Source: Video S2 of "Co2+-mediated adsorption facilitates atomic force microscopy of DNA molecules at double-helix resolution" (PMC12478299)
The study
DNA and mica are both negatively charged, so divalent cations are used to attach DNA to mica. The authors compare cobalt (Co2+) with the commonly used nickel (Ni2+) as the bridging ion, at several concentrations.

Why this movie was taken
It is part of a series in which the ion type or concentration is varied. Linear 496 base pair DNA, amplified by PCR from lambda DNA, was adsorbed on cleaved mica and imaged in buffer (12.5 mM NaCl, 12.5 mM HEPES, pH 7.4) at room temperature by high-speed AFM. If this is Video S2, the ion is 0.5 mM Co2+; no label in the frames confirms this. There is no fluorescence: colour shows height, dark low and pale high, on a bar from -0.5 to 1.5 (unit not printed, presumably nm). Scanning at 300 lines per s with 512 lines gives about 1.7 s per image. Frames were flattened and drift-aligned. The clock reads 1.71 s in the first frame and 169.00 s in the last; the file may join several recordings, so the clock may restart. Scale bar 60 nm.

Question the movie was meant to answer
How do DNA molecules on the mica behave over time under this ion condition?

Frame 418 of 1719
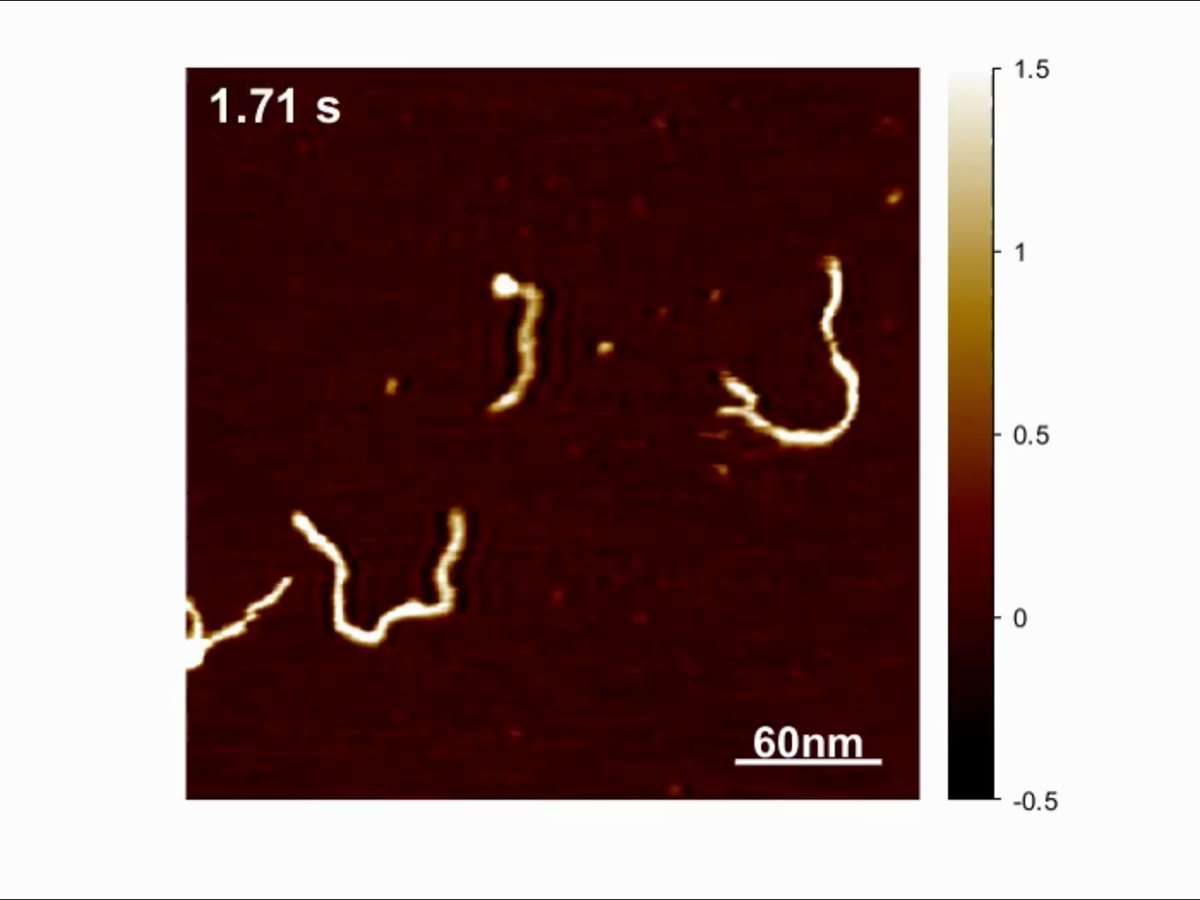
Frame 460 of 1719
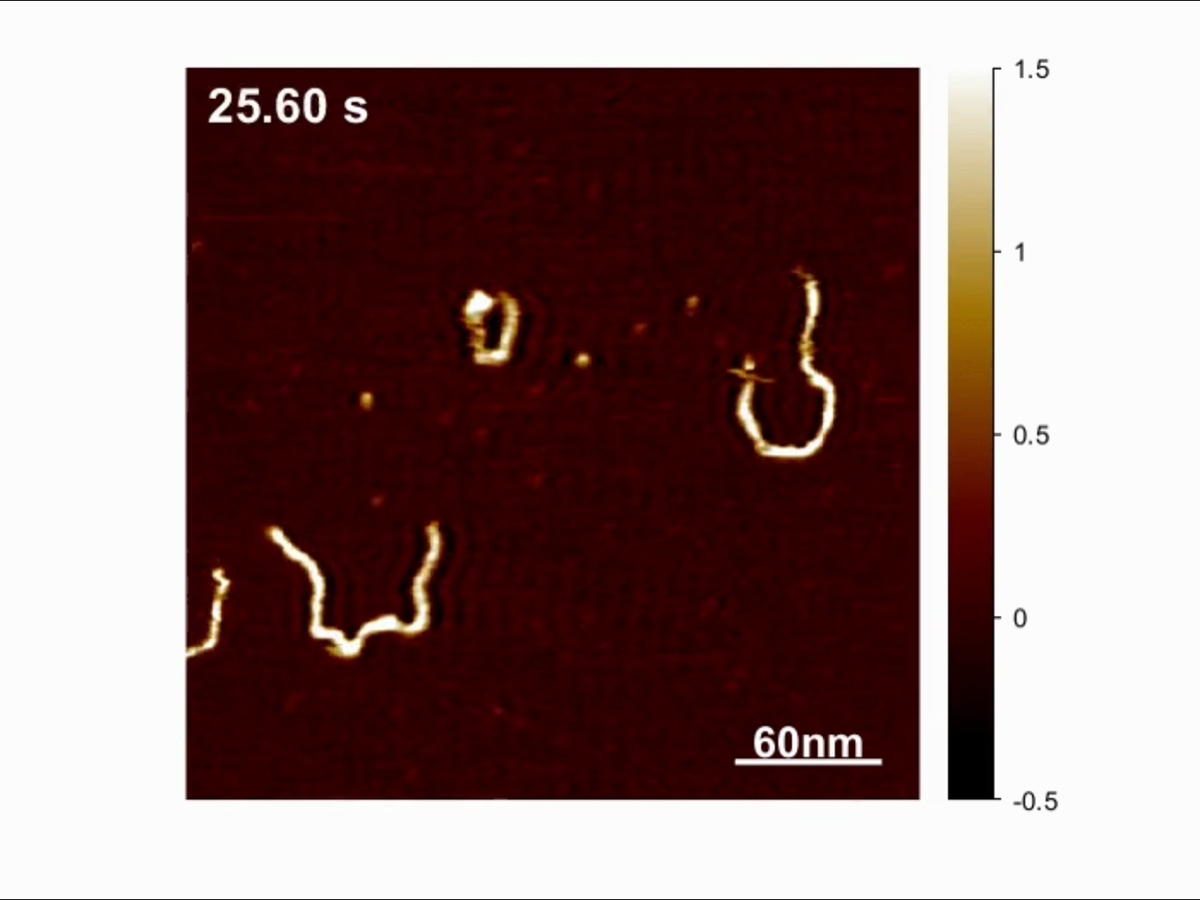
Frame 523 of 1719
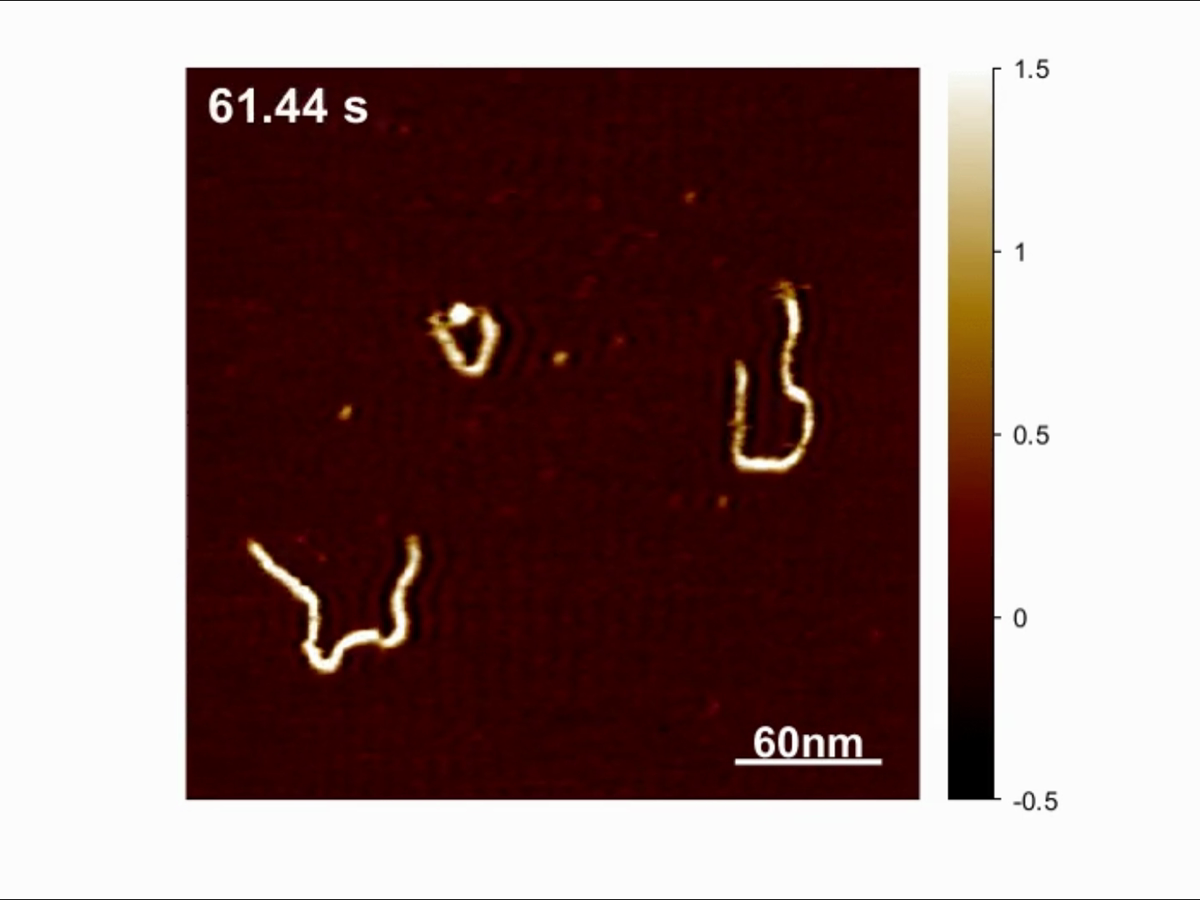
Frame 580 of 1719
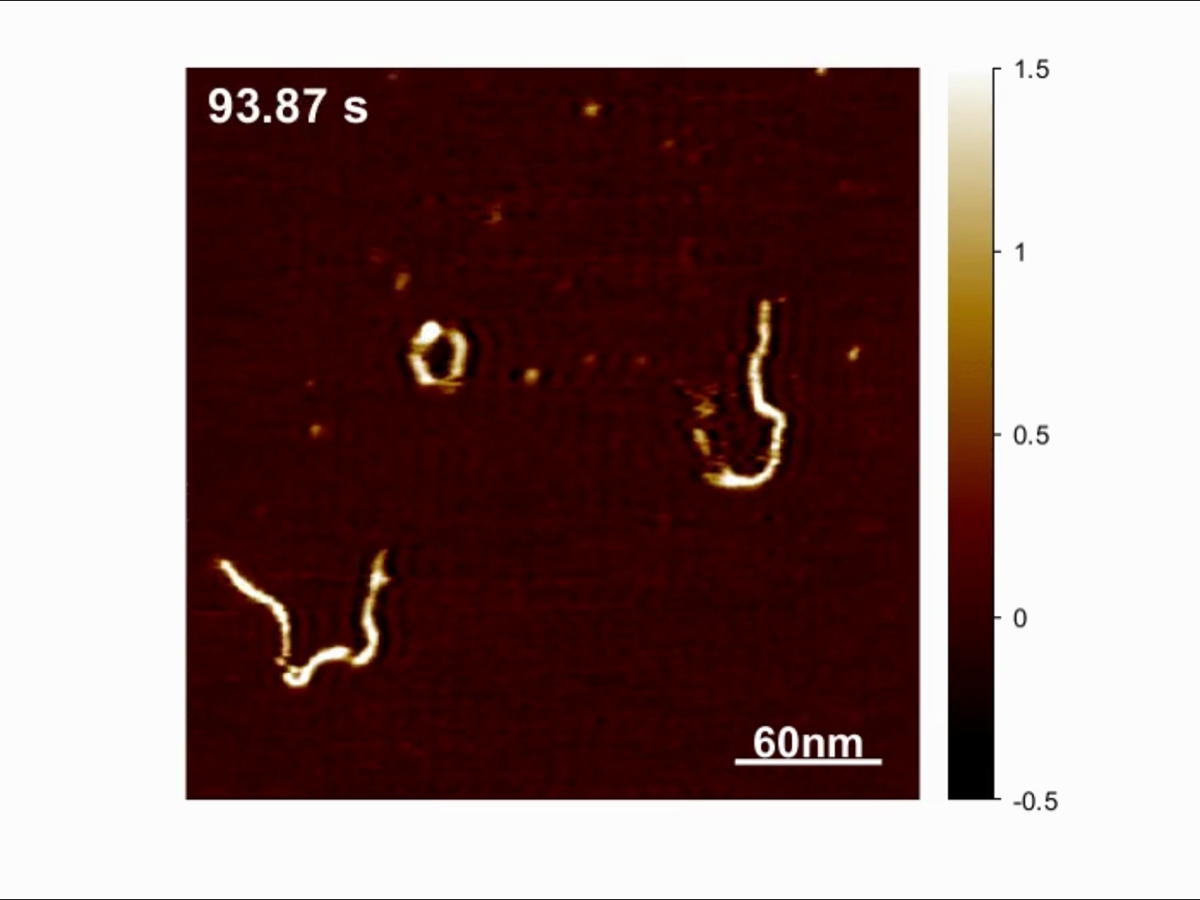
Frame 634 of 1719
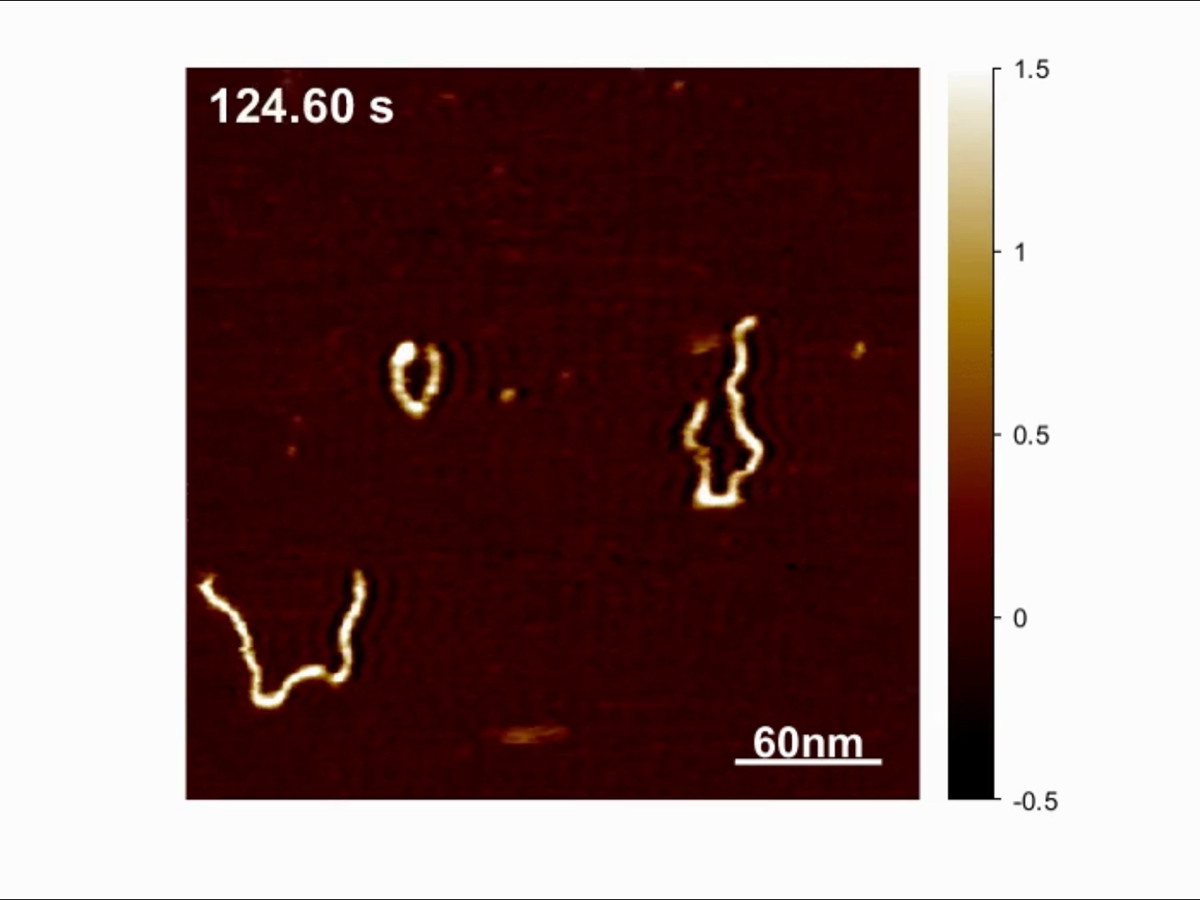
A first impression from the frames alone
Hinges in different molecules seem to fall at a similar distance, roughly 35-50 nm, from one DNA end. Seen or measured: the 2B hook arm pivots as a piece of about 40 nm, the 2C corner starts about 45 nm above the foot, the mobile upper part of the 2D lower molecule is about 45 nm long, and the 2E arm is about 37-40 nm from apex to tip. Established: all are copies of the same 496 bp PCR product, so a bend or flexible site set by sequence would recur at one contour position. Inference: the hinges could mark a shared sequence feature near one end. The rival reading is that an end segment near the persistence length (about 50 nm) swings as a rod, or that the sample is too small. The notes contrast contact lifetimes but never align the hinges along the contour.

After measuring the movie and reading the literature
No shared hinge position shown in these DNAs
A few DNA molecules in this atomic force movie bend or swing about 35-50 nm from one end, but only 18 of 40 identical molecules traced in four movies have a lasting bend there, exactly what randomly placed bends would give.

All the DNA molecules here are copies of one 496 bp PCR product, so a built-in hinge should recur at one distance along every molecule. The tests that could settle this, one labelled end, another amplicon and predicted curvature, could not be run. What could be done was to trace every open, near-full-length molecule in four of the paper's movies; 40 had enough scans.

The boldest claim I keep is negative. A lasting bend 35-50 nm from an end occurs in 18 of 40 molecules, where randomly shifted profiles give 17.8. Of 77 lasting bends 22 lie in that window, and of 37 strongest bends 10 do, neither more than chance (p=0.22 and 0.41). Featureless simulated chains give similar bend sizes and a similar share.

Of the four named hinges, only the 2B hook is a lasting bend within the range, at 40-46 nm. The 2E apex is equally lasting but at 31-34 nm. The 2D lower molecule bends at changing places, and the 2C corner is sharp only early, with an uncertain end. Other lasting bends were not listed.

Some measurements go the other way. Bends are not quite uniform, being rare near the ends (KS p=0.027). The folded bending profile is highest at 44-53 nm in all four movies, an agreement with p=0.01 that I tested only after seeing it. The best common alignment peaks at 43-50 nm, with p from 0.05 to 0.29 depending on the null. A fluctuation signal near 51 nm disappeared with a robust spread measure or a fairer null. The tests would find a 0.2 rad site in every molecule but not 0.1 rad in half of them. A faint site is therefore possible, at about 12%.

The rod reading also fares poorly as a general account. On average movement fades from tip to middle. Single ends vary: 12 of 44 fit a straight decline, 16 a step, 16 a break, and only 7 of 44 fitted breaks lie at 35-50 nm. What fixes each individual bend remains untested.

The paper shows what appears to be the 2E arm in Fig. 5A and describes mobile ends, but maps no hinges (also Figs 1 and 6). The nearest paper opened finds DNA to bend as a uniform elastic rod in solution. The first reader saw real bends; the shared position is not shown.

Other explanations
1. Sequence-set bend or flexible site at one contour position: about 12%. Decisive tests that could not be run: one labelled end, a different or shifted amplicon, and predicted curvature (only primers, not the full sequence, were available).
For: folded turn highest at about 40-55 nm in 4 of 4 movies (post hoc p=0.01); best-aligned consensus peaks at 43-50 nm, p=0.05-0.08 with phase-scrambled nulls; one of six trimming/detrending settings for turn gave p=0.015.
Against: 18 of 40 molecules equals chance; alignment p=0.11-0.29 with full-shift nulls; folded scan over all windows p=0.24. The fluctuation signal at 51 nm (phase null p=0.005-0.025) has p=0.22-0.43 with the full-shift null and disappears with a robust spread (p=0.24-0.96).
Power: a 0.2 rad site in every molecule would be found 92-100% of the time, 0.1 rad in half of them only 12-15%.

2. End segment near the persistence length swinging as a rod: about 8% as a general account. 16 of 44 ends fit best as a linear-to-flat break, but break positions are spread rather than set at 50 nm.

3. Local surface contacts or tip drag fixing individual bends: plausible and compatible with the favoured account, untested. Ends in 2D look line-broken; the paper invokes uneven adsorption and tip effects, for 0.25 mM Co2+.

4. Pure tracing artefact: unlikely for 2B and 2E, whose overlays sit on the DNA; plausible for 2C because of the foot.

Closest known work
Nearest opened: PMC4267637 (Mazur and Maaloum 2014, passages). AFM in solution finds DNA a uniform elastic rod with 56 nm persistence length, strong kinks statistically negligible. Same: bends as in a worm-like chain. Differs: pooled bend statistics, not repeated scans of one amplicon. What is left as new here is only a null result on 40 molecules plus a weak, post hoc hint near 44-53 nm.
PMC12478299 (source, opened): same molecules, end mobility and the 2E-like arm; no hinge mapping.
PMC4633100 (passages): short DNA on aminopropyl-mica is worm-like down to about 20 nm; cites earlier flexibility and static-curvature mapping by microscopy.
Buzio et al. 2012 (AFM mapping of intrinsic curvature): seen only as reference 44 in a check, not found by search, not opened.
PMC7887228 (abstract only): kinks in supercoiled minicircles; differs by torsional stress.

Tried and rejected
- Unknown-orientation alignment of mobility and fluctuation first gave p<0.01, but that null broke the end-to-end gradient. Quadratic detrending left mobility and turn at p=0.055 and fluctuation at p<0.01.
- With the interior trimmed and quadratically detrended, several settings were low: turn p=0.015-0.11, fluctuation p<0.01-0.055, mobility p=0.015-0.11; linear detrending gave p=0.07-0.92. Shifting before detrending raised turn to p=0.20-0.29 and fluctuation to 0.22-0.43; mobility was not rerun that way.
- Agreement between movies {1,4} and {2,3}: r=0.60 for turn (p=0.28), 0.68 for fluctuation (p=0.16).
- My first statement that a steady mobility decline explains the 34.5 nm half-fall is dropped for single ends: only 12 of 44 fit best as linear.
- 'All four movie maxima within 42-55 nm' has p=0.001, but the range was drawn round the data and is not used as evidence.
- Looped, crossed or border-cut molecules were not traceable. 2A x72, 2C and 1C x147 have few or noisy traces.

